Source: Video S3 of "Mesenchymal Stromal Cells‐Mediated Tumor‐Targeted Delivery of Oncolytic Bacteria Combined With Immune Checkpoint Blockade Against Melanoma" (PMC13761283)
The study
The authors load attenuated Salmonella typhimurium VNP20009 (VNP) into human umbilical cord mesenchymal stromal cells (MSCs), inject these or free bacteria into the tail vein of C57BL/6J mice bearing subcutaneous B16F10 melanoma, and compare where the bacteria go.

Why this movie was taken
It is one of three movies (S2 to S4) from intravital imaging of the tumour in living mice, at set times after injection (18, 24 and 48 h in the study). Blue marks tumour blood vessels, red is DsRed made by the bacteria (VNP-DsRed), and green, where used, is EGFP in the MSCs. Single panel, 241 frames. The caption does not give the treatment (free VNP, MSCs or loaded MSCs) or the time after injection, and the two frames checked have no printed labels, clock or scale bar and no obvious green. Frame interval and scale are not stated; whether it is a time series or a depth series is also not stated.

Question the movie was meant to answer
Where is the bacterial signal relative to the tumour blood vessels, and does it move or change during the recording?

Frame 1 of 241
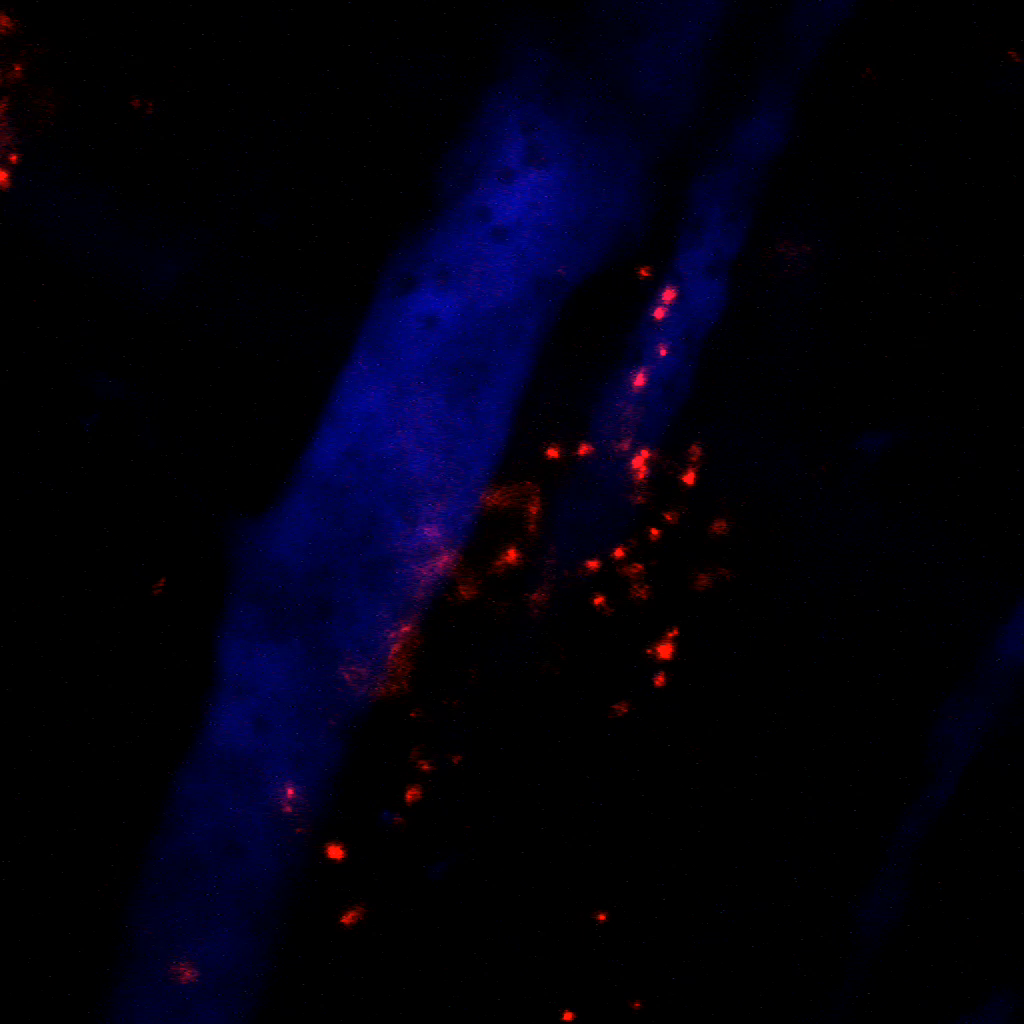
This is living B16F10 melanoma, fed by blood vessels and seeded from the circulation with attenuated Salmonella. Tumour vessels are typically irregular and leaky, and VNP, a purine-requiring strain with weakened lipid A, is known from other work to enter through them and multiply in poorly perfused, nutrient-rich tissue. MSC carriers are meant to improve that delivery. The recording asks whether bacteria lie in the blood, at the wall or in the tissue, and whether they move.

A wide vessel runs beside a narrower one. The vessel label fills the wide lumen except for small dark gaps, probably blood cells excluding a plasma tracer, so this vessel is probably perfused. Most DsRed puncta lie outside the labelled lumens, clustered around the faint lower end of the narrow vessel and beside the wide one. A row overlaps the narrow vessel, but one optical plane cannot separate bacteria inside it from those on its wall. If the gaps are red cells, the similarly sized puncta are probably bacterial clumps or bacteria inside host cells. Diffuse signal along the wide vessel's flank might be perivascular phagocytes holding DsRed, or autofluorescence. No EGFP-positive MSC is evident, which does not establish the treatment. Bacterial signal is therefore already largely perivascular; its motion is untested.

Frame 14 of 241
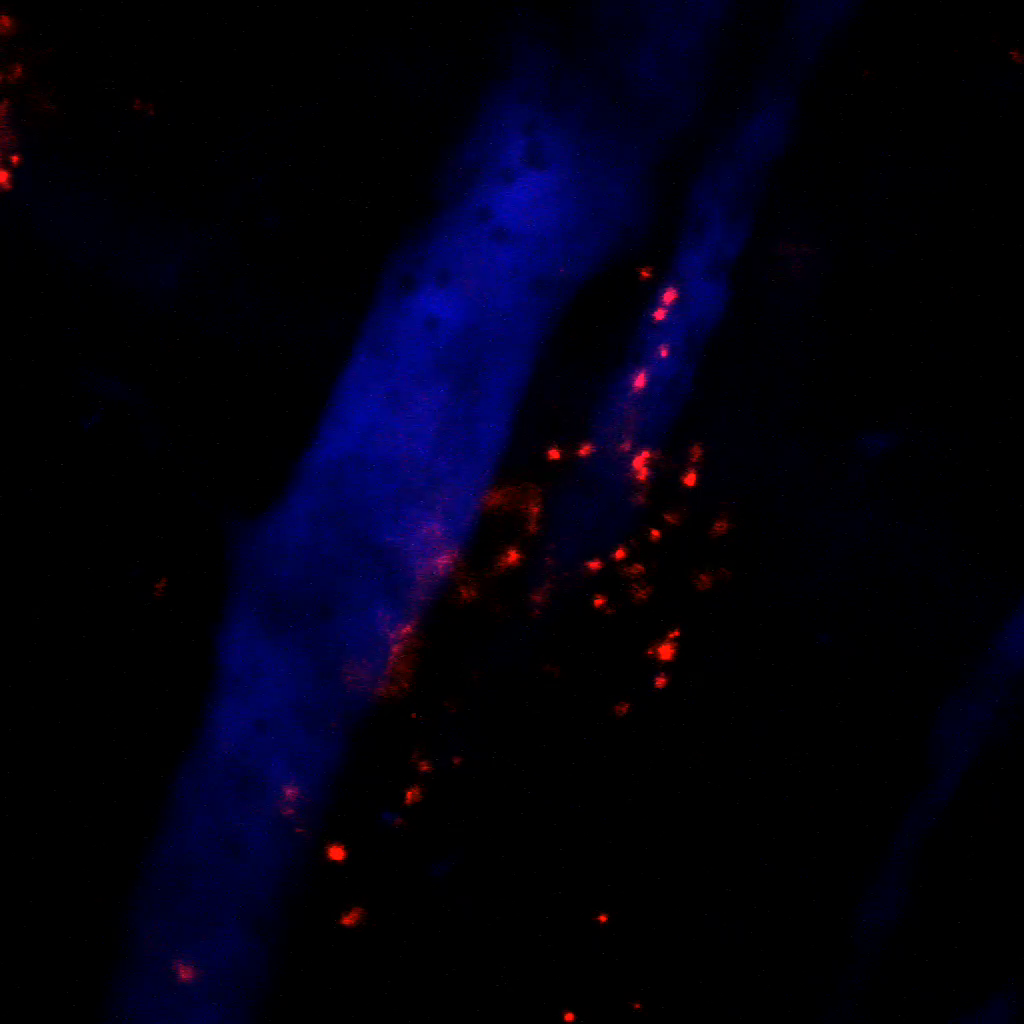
Blood flows through the wide vessel while the bacteria beside it stay put. The fine light-and-dark pattern in the vessel label, probably blood cells displacing plasma tracer, slides along the lumen toward the end where two weak DsRed deposits overlap it, by roughly half a dark gap's diameter per frame. That steady travel makes this a time series of a perfused vessel.

Several round dark gaps in the upstream stretch do not move with the blood. They are therefore probably leukocytes stuck to the wall, not red cells being carried along.

Every bright DsRed punctum, in the tissue and in the row along the narrow vessel, keeps its position relative to its neighbours. Free swimmers or bacteria carried by moving blood should scatter, so the tissue puncta are probably trapped in matrix or inside cells. The narrow vessel shows no coherent flow of this kind, so its row might be fixed to the wall, held in wall-associated cells, or lodged in slow blood.

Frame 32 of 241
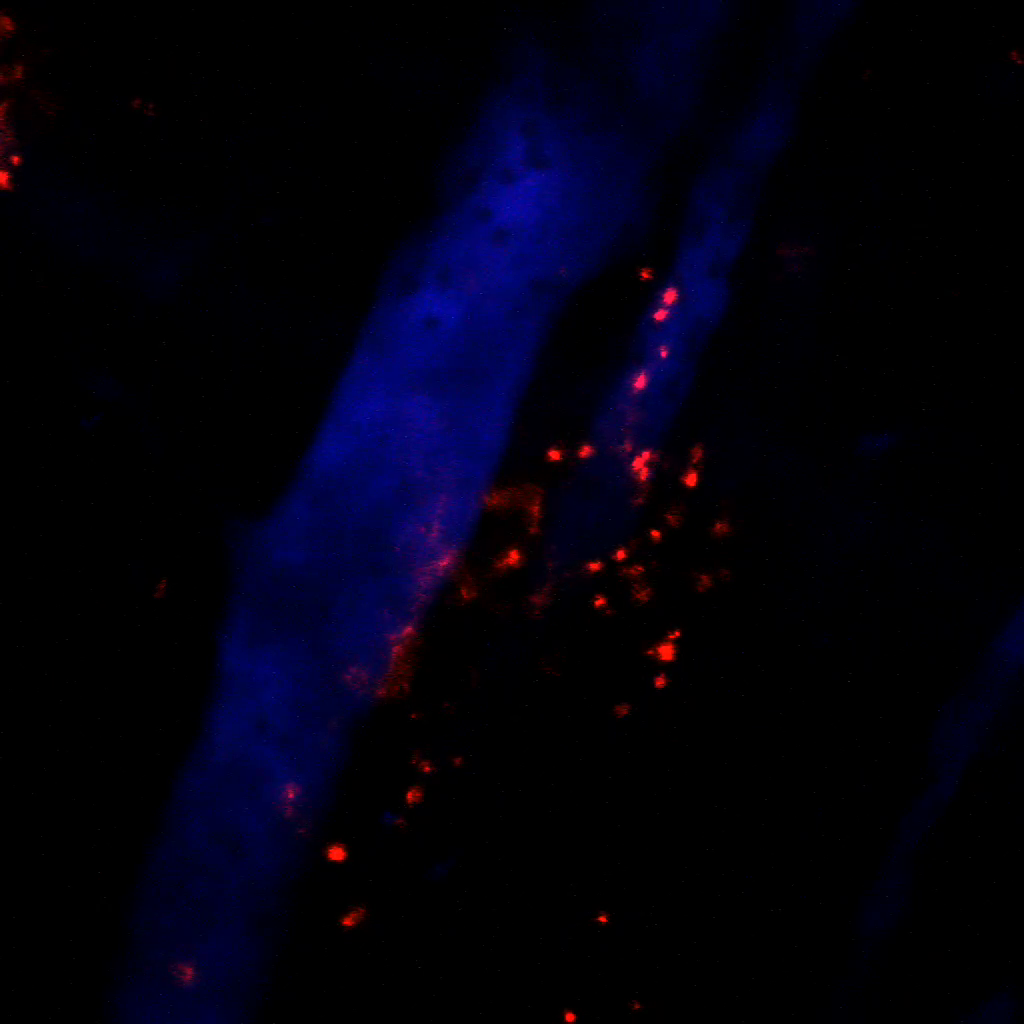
The bacterial signal stays anchored while blood keeps moving past, with no sign of spread or growth over this interval. The DsRed puncta along the narrow vessel and in the neighbouring tissue keep the same spacing, and none divides, merges or crosses a vessel edge. Small clusters also keep their outlines, which fits bacteria held inside host cells or packed in matrix better than free swimmers. The frame interval is not given, but blood advances only about half a cell diameter per frame, so these frames probably cover seconds; that is far too short to judge multiplication or slow host-cell migration.

In the wide vessel the mottling of the label goes on travelling downstream at an unchanged pace, as passing blood cells would make it. The round dark gaps upstream stay fixed against this stream, which supports cells adhering firmly to the wall.

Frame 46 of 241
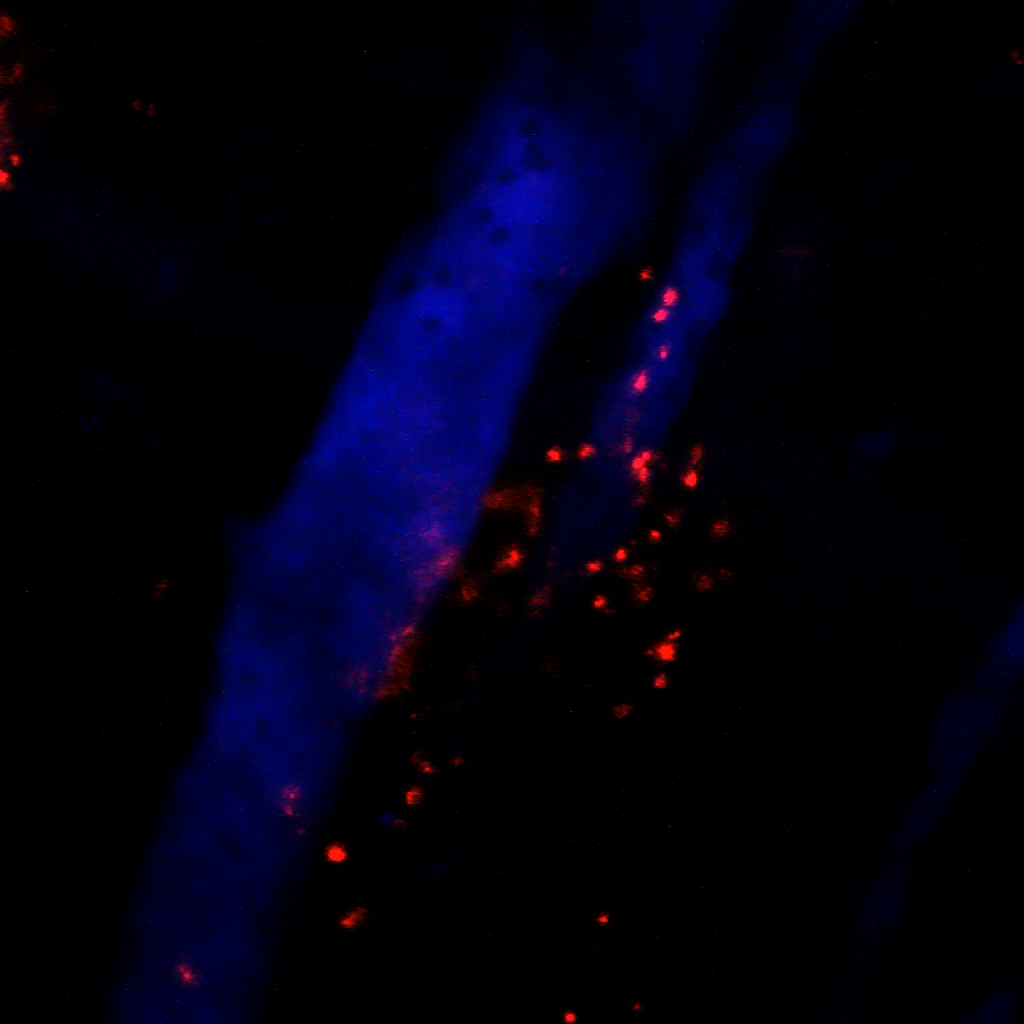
The bacterial deposits remain immobile, and the weak DsRed-channel haze overlapping the wide vessel flickers because blood passes across it. The puncta along the narrow vessel and in the surrounding tissue keep their spacing, with no arrival, loss or division, so the tumour's bacterial load is not visibly redistributing here.

The haze keeps its base on the vessel flank, but its fine texture drifts downstream much like the vessel label and dims where the label is dark. The bracket-shaped signal just outside the vessel holds its form. This contrast fits a fixed source, perhaps a wall-associated phagocyte or autofluorescence, seen through blood whose cells block some of the light; it does not show bacteria moving in the lumen.

The round dark gaps upstream hold position and contrast, so persistently adherent cells remain the likeliest reading.

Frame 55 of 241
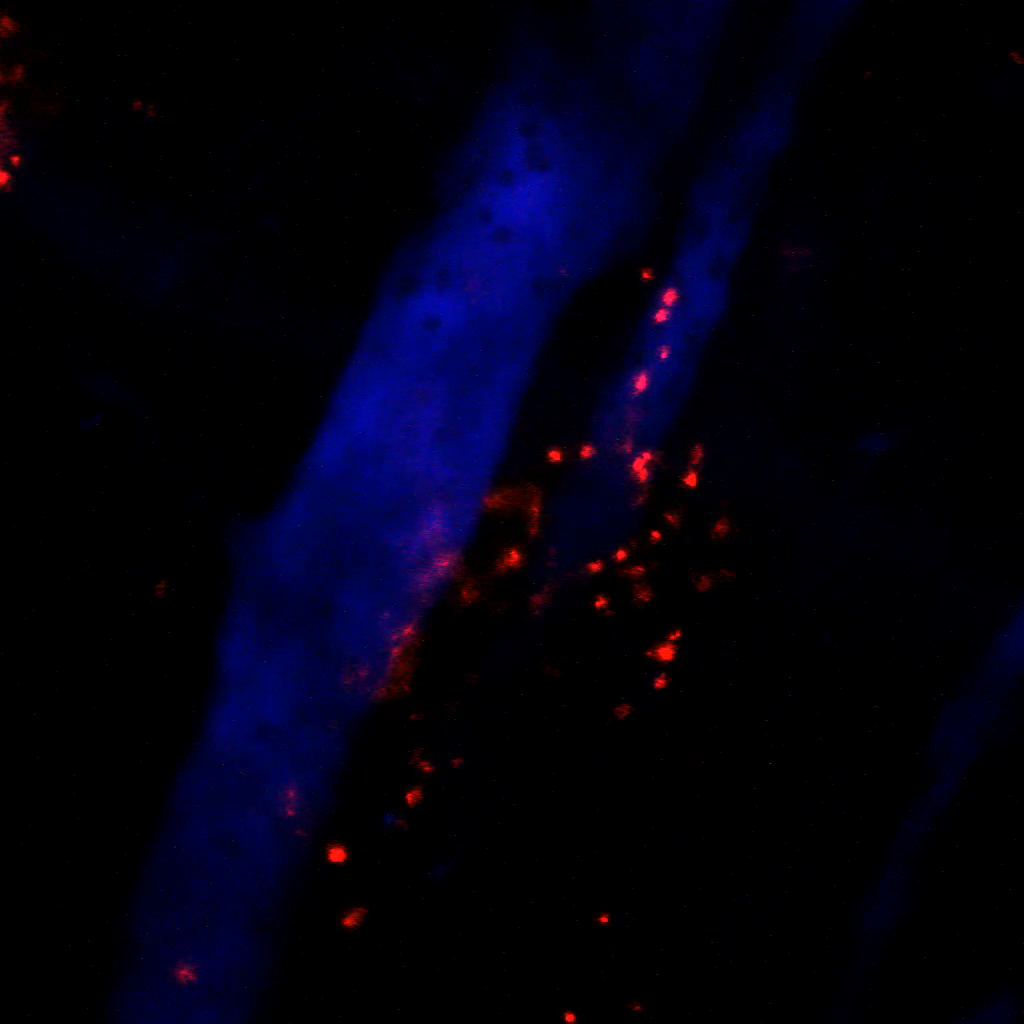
The bacteria remain locked in place, with no visible redistribution, growth or clearance. DsRed puncta in the tissue and along the narrow vessel keep their positions, and the haze over the wide vessel varies no more than it does between neighbouring frames.

Two weaker deposits overlapping the downstream part of the wide vessel also stay put, although blood streams along that vessel. They flicker several times more than equally bright deposits in the tissue, and they dim when the vessel label over them darkens. Passing blood cells are probably blocking their light, which would place them on the far wall or just beneath the vessel, not adrift in the blood.

The dark gaps upstream keep their arrangement against the flow. Leukocytes adhering to vessel walls often crawl in other tissues, so if these are leukocytes, they are firmly arrested or the interval is too short to reveal crawling.

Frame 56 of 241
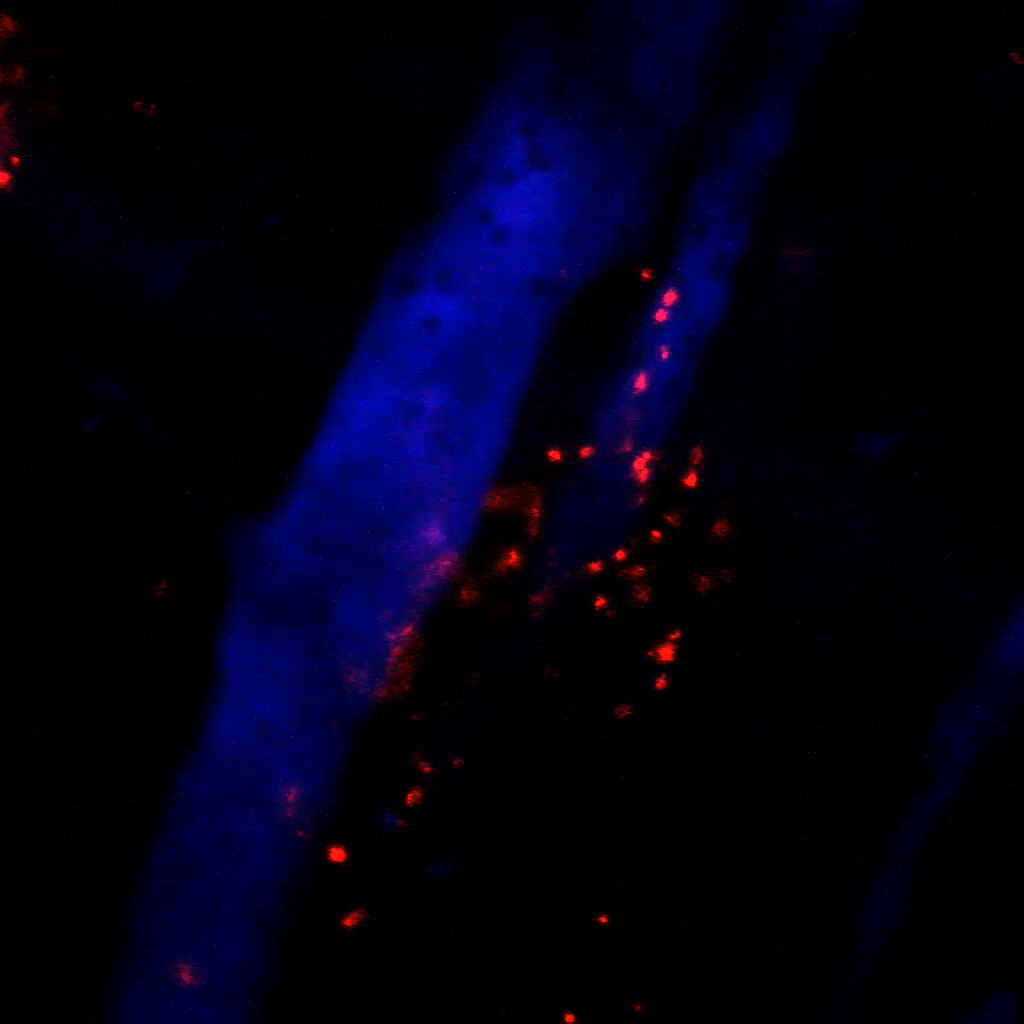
The bacteria do not visibly move across this single frame step, while the blood beside them does. Every DsRed punctum, in the tissue and along the narrow vessel, stays where it was, so the deposits still look held in place by host cells, vessel wall or matrix.

The mottling of the vessel label moves downstream within the wide vessel, while the distinct dark gaps stay fixed. Arrested cells on the wall with blood moving past would give exactly this. The haze overlapping the flank goes from a streak to a slightly more compact patch, about as much as it varied over longer gaps, so it needs no bacterial movement to explain it.

The label also brightens by about a sixth, but in every vessel and in label specks outside them at once, so illumination or detection changed, not blood content.

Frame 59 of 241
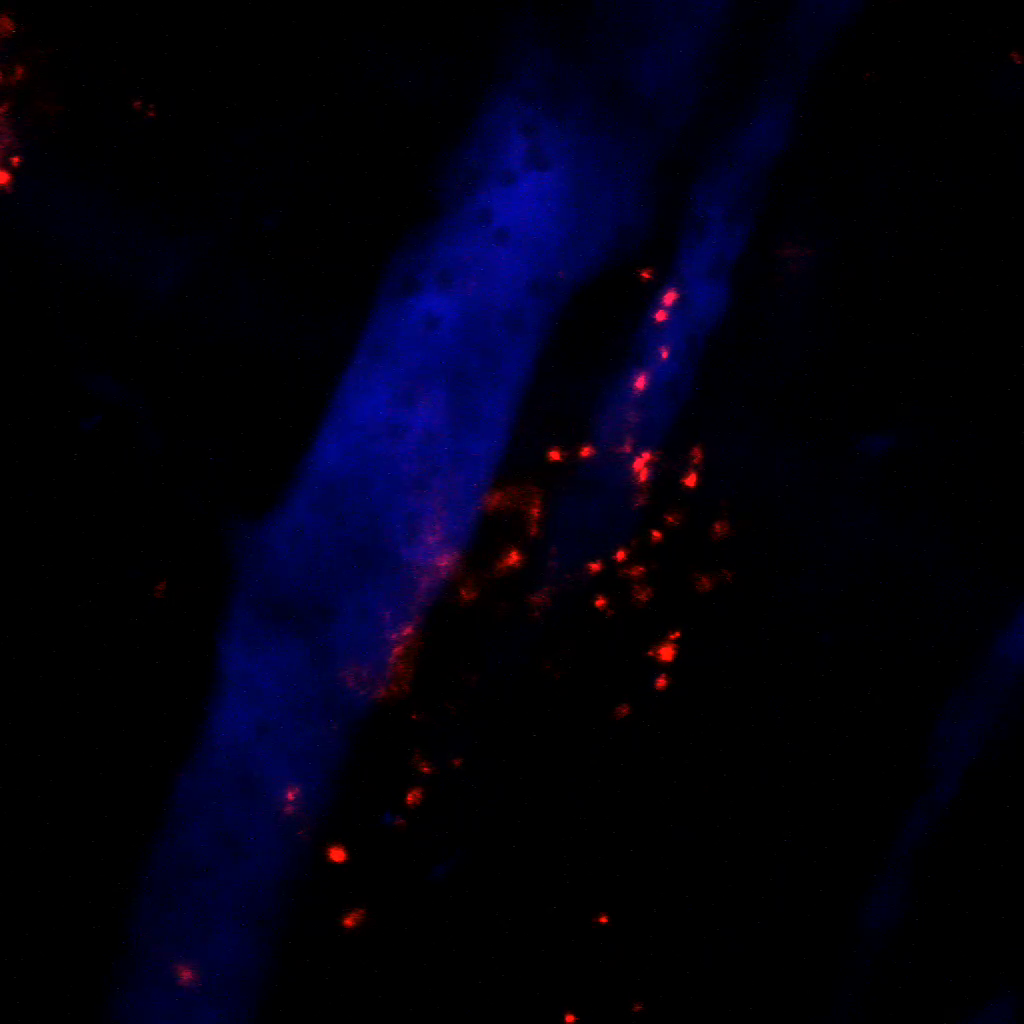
The bacteria again show no real change over these three frames, though the blood pattern in the wide vessel advances by roughly one dark gap's diameter. The DsRed puncta along the narrow vessel and in the tissue keep their positions and spacing, so the deposits still behave as if fixed to the vessel wall, held in matrix or carried by stationary host cells.

The compact patch of haze over the wide vessel's flank thins back into a streak, reversing the change in the last note. That return fits a fixed, weak source seen through passing blood, with no need for bacteria to enter or leave the vessel. The upstream member of the two weak deposits over that vessel looks more clearly paired, but it stays in place. It lies where blood cells cross the light path, so such a change is not evidence of division.

The main dark gaps persist against the flow, still consistent with arrested cells.

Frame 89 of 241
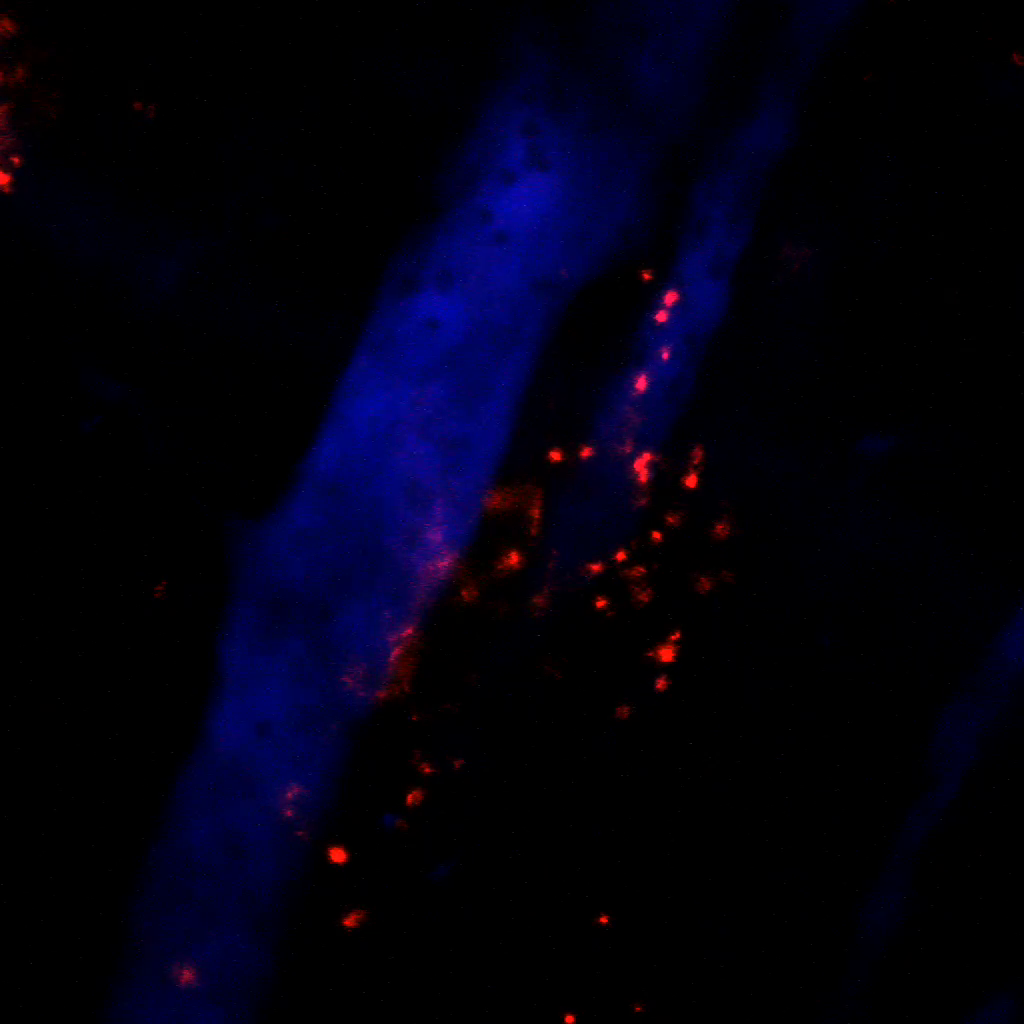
The bacteria stay where they lodged through this longer interval, with no net spread, growth or clearance. Part-way through, near frame 73, the whole tissue jerks sideways by about a quarter of a punctum's width and settles back within about three frames. Vessels, arrested cells and bacteria all recoil and return together, as expected if the bacteria are tethered to the tissue; a breath or muscle twitch probably caused it. DsRed puncta keep their spacing and brightness afterwards. Steady brightness argues against rapid DsRed loss through killing or bleaching, though DsRed is stable and can outlast the bacterium that made it.

The weak, more upstream deposit over the wide vessel, which looked paired in the last note, now breaks into a few dim specks at the same site. It fluctuates in between as blood crosses it, so this shows neither division nor dispersal.

The round upstream gaps persist. Farther down, most dark patches travel with the blood, so a sharper one there is more likely a passing cell than one that has settled.

